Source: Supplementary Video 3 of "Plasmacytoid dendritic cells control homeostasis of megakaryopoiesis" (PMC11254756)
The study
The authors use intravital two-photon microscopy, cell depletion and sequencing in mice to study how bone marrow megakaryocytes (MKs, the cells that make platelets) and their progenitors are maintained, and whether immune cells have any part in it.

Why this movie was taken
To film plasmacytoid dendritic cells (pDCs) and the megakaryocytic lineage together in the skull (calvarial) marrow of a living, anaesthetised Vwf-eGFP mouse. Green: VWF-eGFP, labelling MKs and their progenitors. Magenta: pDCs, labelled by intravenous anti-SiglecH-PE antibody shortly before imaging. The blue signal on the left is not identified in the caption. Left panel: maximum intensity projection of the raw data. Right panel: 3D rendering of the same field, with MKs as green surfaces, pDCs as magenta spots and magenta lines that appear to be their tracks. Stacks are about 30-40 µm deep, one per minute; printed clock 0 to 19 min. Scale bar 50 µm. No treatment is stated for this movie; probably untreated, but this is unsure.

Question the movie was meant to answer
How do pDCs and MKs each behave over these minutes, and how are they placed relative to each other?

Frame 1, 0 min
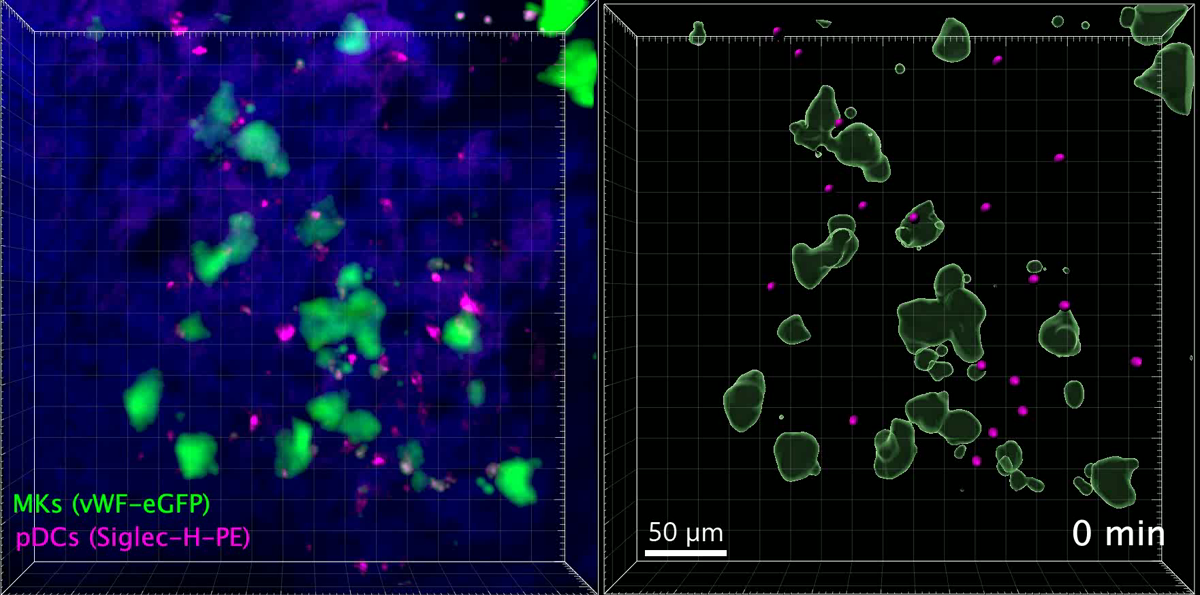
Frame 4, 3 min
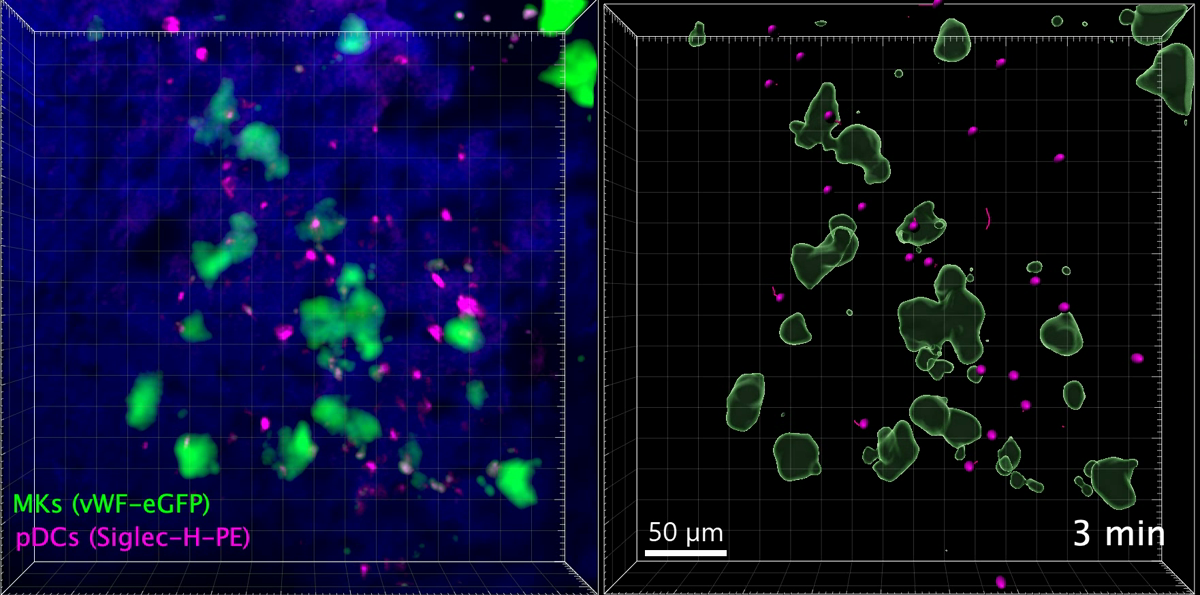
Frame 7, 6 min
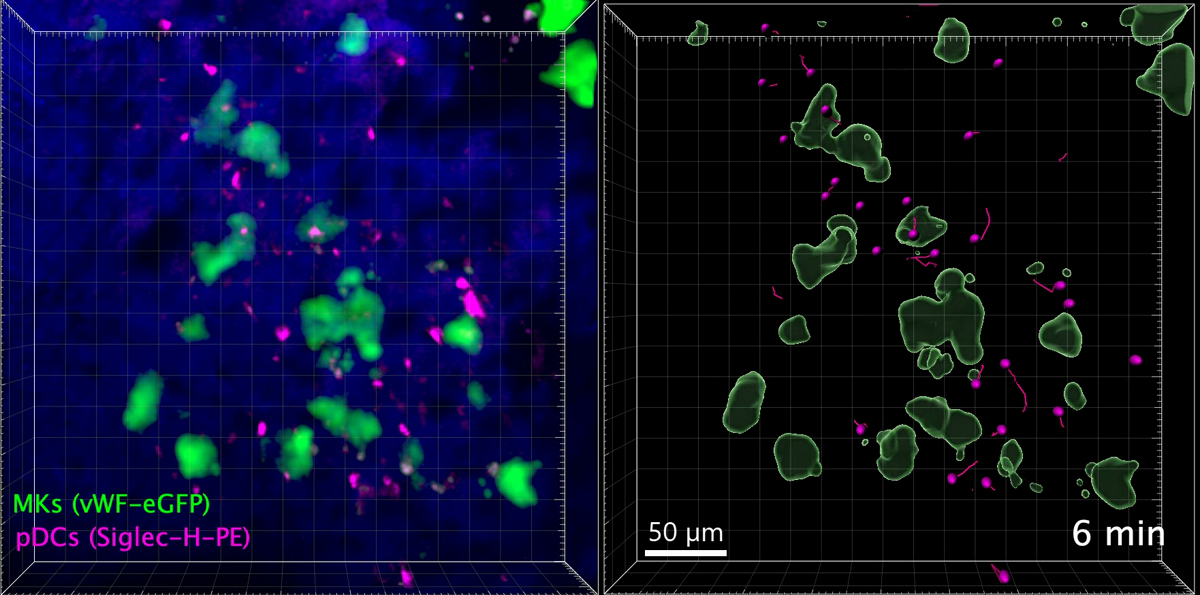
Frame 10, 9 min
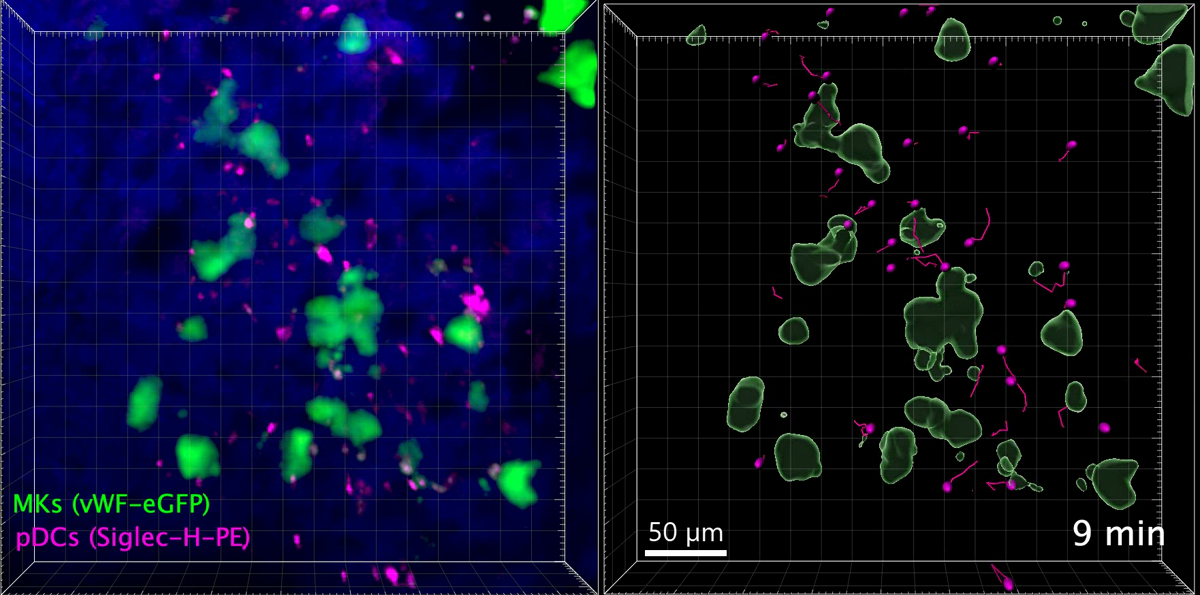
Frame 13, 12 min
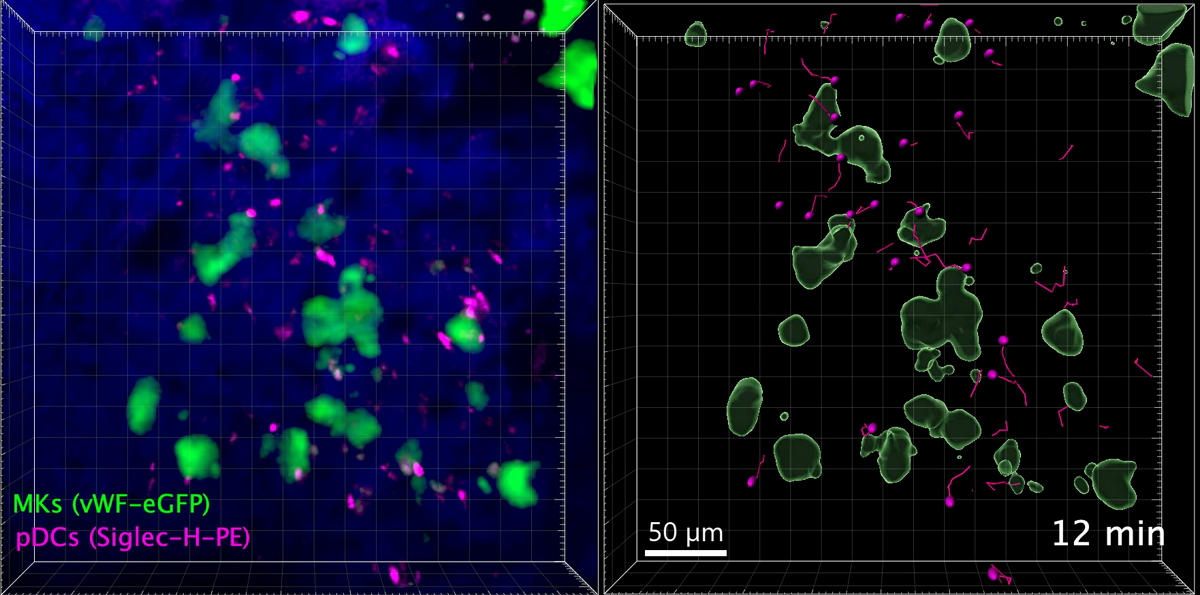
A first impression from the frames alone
One MK holds a persistent but constantly rearranging group of pDCs while similar MKs have few. Seen: bright pDCs flank this MK from the first frame. They compact into a clump by about frames 7-10, loosen along the MK edge by frames 13-14, spread onto its upper half at frames 14-17 and gather on its upper rim at frames 18-20. Most other large MKs have none or one bright pDC nearby during the first ten minutes. Established: pDCs sense nucleic acids and can release type I interferon. Inference: this MK may be stressed, dying or otherwise attractive, which would make it a candidate for local immune sensing of a single MK. A fixed pDC niche or vessel beside it could produce the same picture.

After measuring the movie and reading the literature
A shifting immune-cell huddle on one platelet-making cell
In one 19-minute film of living mouse marrow, one of 16 platelet-lineage cells kept a small, reshuffling group of virus-sensing immune cells at its edge in every frame, but stricter tests could not show that the cell itself draws them, and nothing shows that it was dying.

Plasmacytoid dendritic cells (pDCs) patrol the marrow and, in the source paper, watch megakaryocytes (MKs) for signs of death. The first reader saw one MK holding a group of pDCs while similar MKs had few.

First, what speaks against a special MK. When the time-averaged pDC picture is shifted as a block, keeping pDC clumping, some MK gathers as many pDC peaks in 40% of trials, and as much pDC area in 9% (density 4.6%). Tests of 3D contact, vessels, cell death and interferon cannot be run on this movie.

The group itself is real. One of 16 scored objects, this MK, had at least two pDC peaks within 10 µm in 20 of 20 frames; the next had 13. Bright pDC signal fills 9.8% of its zone on average, against 3.3% for the next, and three MKs of comparable brightness have almost none. The group rearranges: a clump grows to frames 9-10, splits into four or five pieces by frames 12-15, and re-forms as two or three bodies. One left-flank cell barely moves for eleven minutes, then crawls across the MK's face to the upper group. That is one cell; pDCs near this MK are not slower overall. Late on, another MK gathers five or six peaks, more than the target.

Is the MK dying? The movie cannot say. Outline and GFP are steady and green does not fall under the crossing cell, so no fragmentation or uptake is seen; early apoptosis could be invisible. A vessel is a serious alternative. Fading red haze, as a circulating antibody might give, is second highest here and ranks with pDC signal across objects (Spearman 0.77), even with wider masking of pDC glow or without the target (0.64-0.75). Yet the haziest MK has fewer pDCs, and shared depth may contribute. Most MKs lie by vessels anyway (Extended Data Fig. 5e).

The paper already reports the general result: pDC enrichment near MKs and contact at about 15% of them. Fig. 2a appears to draw this field, with looping tracks at this MK, unremarked. Arrest and clustering of marrow pDCs are known near macrophages in malaria (PMC9648966). What remains new is a description of one MK over time.

Conclusion: a confirmed single example, ordinary pDC crowding most likely, cause undetermined. Per-MK counts and dwell times from raw stacks, with vessel and apoptosis markers, would decide it.

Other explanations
1. MK stressed or early apoptotic and attracting pDCs (about 15%). For: apoptotic MKs and their DNA activate pDCs; contacts double on platelet depletion. Against: no shape or GFP change in 19 min; block-shift test weak; the pDC-MK distance histogram did not shift with induced MK death; pDCs there are not slower. Early apoptosis could be invisible in GFP, so not excluded.
2. Projection coincidence, group at another depth (about 12%). For: maximum projection only; weak chance tests. Against: the rendered spot sits at the MK tip, the flank cell crosses and rejoins, and Fig. 2a draws tracks at this MK.
3. Clump partly a phagocyte that took up antibody (about 10%). For: saturated brightness. Against: it breaks into several moving pieces; SiglecH-bright cells were mostly BST2-bright in histology.
4. Drift, focus or splice artefact (<3%): drift 0.3 px or less.

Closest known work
Nearest opened: PMC11254756 (source). Same cells and apparently the same field; pooled proximity and contact fraction. Left as new: one MK described over time, with pDC number and rearrangement.
PMC9648966 (opened in passages): pDCs are motile in naive marrow, arrest and cluster near CD169+ macrophages in malaria. Same: clusters and arrest of marrow pDCs. Differs: infection and macrophages, not MKs.
PMC9907212 (not opened, abstract): sustained pDC adhesion to SARS-CoV-2-infected cells. Differs: infected cells.
PMC5085251 (not opened): macrophages prime pDCs in malaria marrow.
PMC6494422 (not opened): neutrophils entering MKs; different cell, and no uptake seen here.

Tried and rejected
Drift (none). MK shrinkage or GFP loss (none in the target; another MK at x297, y452 falls 153 to 115 without a comparable pDC group). Uptake of the pDC (green unchanged). Brightness or shallowness alone (comparably bright MKs have almost none). General pDC slowing at this MK (none; 2.25 µm median step as at other MKs), so the pause is a single-cell detail. pDC glow as sole cause of the haze correlation (persists with wider masking and without the target). Vessel as full explanation (haziest MK has fewer pDCs), not proven. Authors' rendered spots as counts (undercount here).

